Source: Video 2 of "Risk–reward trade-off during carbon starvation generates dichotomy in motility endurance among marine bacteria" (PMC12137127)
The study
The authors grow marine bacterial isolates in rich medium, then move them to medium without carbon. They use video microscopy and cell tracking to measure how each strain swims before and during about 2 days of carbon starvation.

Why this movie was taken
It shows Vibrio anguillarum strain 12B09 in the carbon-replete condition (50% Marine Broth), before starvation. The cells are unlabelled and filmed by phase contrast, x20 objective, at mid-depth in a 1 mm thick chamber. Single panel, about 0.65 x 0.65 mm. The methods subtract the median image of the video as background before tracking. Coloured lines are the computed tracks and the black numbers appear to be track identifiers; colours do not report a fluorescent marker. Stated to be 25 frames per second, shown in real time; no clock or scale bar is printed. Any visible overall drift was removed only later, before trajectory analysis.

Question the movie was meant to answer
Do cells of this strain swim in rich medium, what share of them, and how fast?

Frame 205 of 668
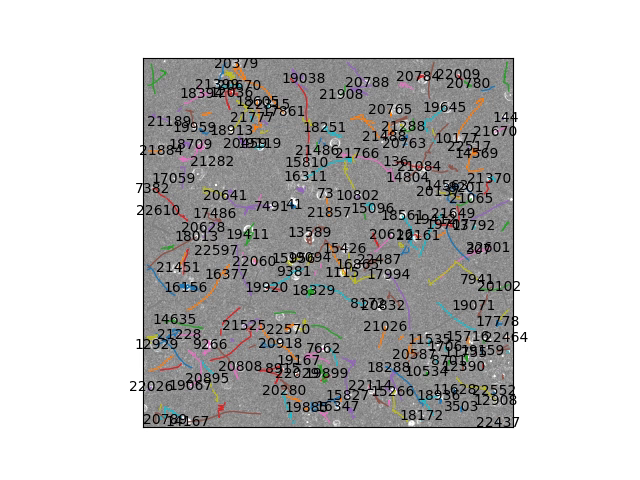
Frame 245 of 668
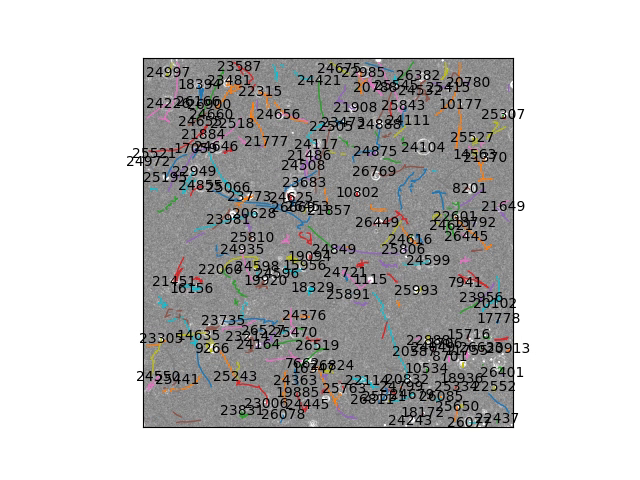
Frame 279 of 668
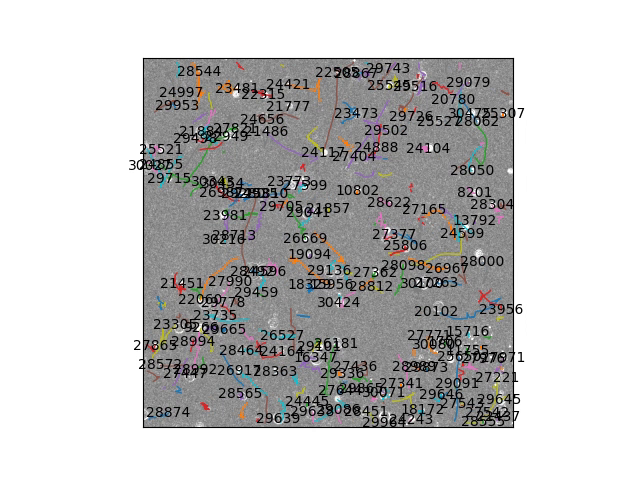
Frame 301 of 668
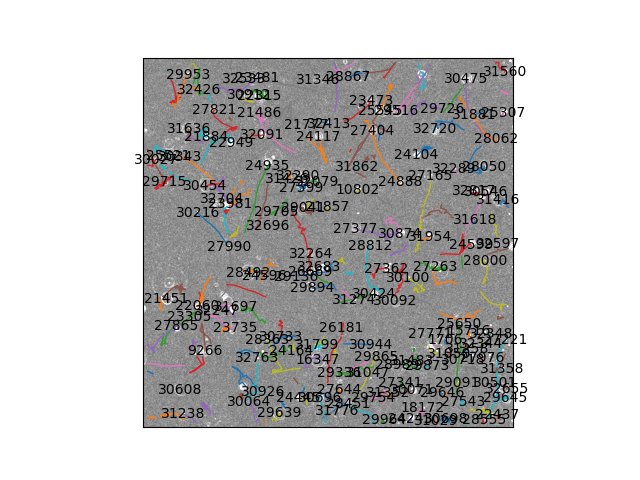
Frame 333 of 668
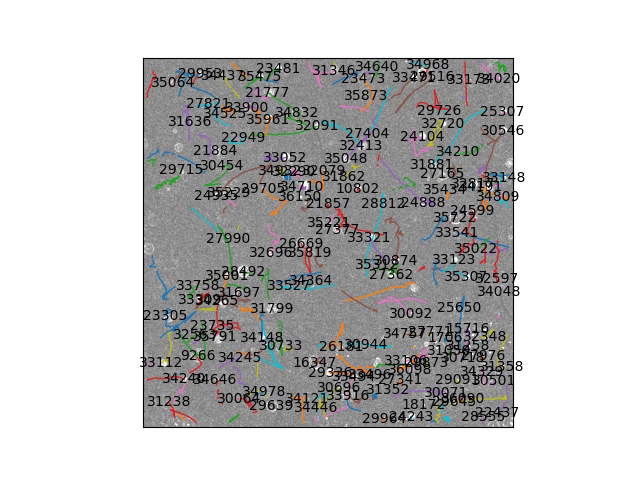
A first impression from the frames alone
Near-retracing reversals can follow one another, so the run-reverse-flick cycle is not strict. Seen in frames: 24117 turns back almost along its own line near frame 257 and again near frame 285, with no evident sharp reorientation between, while 27377 makes a clear sharp turn onto a new heading. Earlier track counts gave two turn classes, with sharp turns more often followed by near-reversals than near-reversals are, which leans toward alternation but falls well short of it. Established: in V. alginolyticus reversals alternate with flicks. Inference: flicks may be skipped or weak in some cells of this strain, perhaps depending on speed or cell, which would change how they explore. Projection can hide a flick directed in depth.

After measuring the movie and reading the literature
Repeated straight-back turns match ordinary run-reverse-flick swimming
Some Vibrio anguillarum cells turn straight back several times in a row, but over 788 tracks this occurs about as often (116 of 371 turn pairs, 31%) as a cycle with a flick at all, or about nine in ten, of its flick points predicts once 3D swimming is filmed flat.

What cannot be decided comes first: without 3D tracks or a visible flagellum, no single turn here can be called a flick or a reversal, and flicking at 90% of its chances cannot be told from 100%.

Many single-flagellated marine bacteria run forward, reverse, and then flick through roughly 90 degrees. The first reader saw cell 24117 turn back along its own line twice and proposed that Vibrio anguillarum 12B09 sometimes skips the flick.

The sight is real in 2 of 4 named cells. Reading the printed track numbers recovers paths. Cell 24117 makes a sharp turn near frame 239, then three near-reversals near 247, 257 and 285, visible in the pixels. Cell 27404 reverses repeatedly; 27377 is mixed; 26669 could not be rebuilt.

The explanation needs a population test, because a flick in depth can look like a reversal. In 788 motile tracks a near-reversal followed a near-reversal in 116 of 371 pairs, 31% (26-36%), and three in a row filled 29 of 588 triplets, 4.9%. Simulated 3D swimmers that flick every time, projected and scored identically, gave 30-33% and 4.7%. Swimmers flicking at 80% gave 41-47%, also after false turns from identity swaps were added; at 90% they gave 33-43%, which overlaps the data. Heavy skipping is therefore unlikely under this model; skipping near 10% is neither needed nor excluded. Run lengths, flick angles and visible depth in the model are assumed.

Some measurements lean the other way. Slow tracks double back more often (23 of 52 pairs against 20 of 80, p = 0.024, uncorrected), though one strict simulation slopes likewise. Starved 12B09 gives 30 of 77, nearer the 90% simulations (37-42%) than the strict ones (24-32%), but its interval, 25-53%, includes both. In 24117 the defocus ring grows until about frames 253-265 and then shrinks, hinting at a true reversal at 257, though the label hides the cell.

The paper reports run-reverse or run-reverse-flick walks, says that run-reverse prevails at low velocity, and in the peer review file the authors agree that both patterns likely coexist in their data. Opened figures show velocities and reorientation frequency, not turn sequences. In V. cholerae, 3D tracking already shows consecutive reversals and about 90% flicking. What is left as new is a 2D count in another species, so interest is low.

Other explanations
1. About 10% of flicks skipped (hook does not buckle), as in V. cholerae. For: fits within error when swaps are allowed; tight pairs 0.146 lie between strict (0.122) and 0.9 (0.224); starved 12B09 gives 0.39 against 0.24-0.32 for strict simulations and 0.37-0.42 for 0.9, though its interval includes strict. Cell 24117: the defocus ring grows to frames 253-265 and shrinks by 275-285, a hint that depth motion reversed at 257; the label covers the cell, and the finer test failed. About 30%; it overlaps the best explanation.
2. Speed- or cell-dependent flick loss. For: P(R|R) 23 of 52 at 25-40 um/s and 20 of 80 above 60 (Fisher p = 0.024, one comparison of several). Against: one strict simulation shows 0.40 and 0.28, others no trend; starved and replete movies do not differ (p = 0.23); no triplet excess; 24117 is not slow. About 15% for this movie.
3. Tracking artefact in 24117: its retracing is visible in the pixels; below 5%.

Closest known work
Nearest opened: PMC8478464 (passages), V. cholerae in 3D: reversals can follow reversals, two flicks never follow each other, no buckling leaves a reversal, flick probability 88-93% in buffer, fewer flicks at low sodium and speed. Same phenomenon; differs in species and method. Left as new: only 2D turn-pair counts in V. anguillarum.
PMC4659942 (flick passages): V. alginolyticus 3D, alternating reversals and flicks.
PMC3707849 (passages): V. coralliilyticus tracks classed as 3-step flick or run-and-reverse, shares varying with oxygen.
PMC4640873 (abstract only): V. alginolyticus forward/backward intervals. Son et al. 2013 (not opened; cited there): buckling.
Searches found no turn sequences for V. anguillarum.

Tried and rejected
Tracks with 3 or more successive reversals are 24 of 788 against 22 of 1,406 simulated, but per triplet the rates agree (0.049 and 0.047). Drift is about 3 um/s and was subtracted. The first turn detector split turns and was replaced. Finer defocus analysis of 24117 failed and was not completed. Swap test and starved null, missing before, were run; the first starved null (0.236) looked like clear skipping, but four of five parameter sets gave 0.28-0.32 and the fifth, with more noise, 0.26.

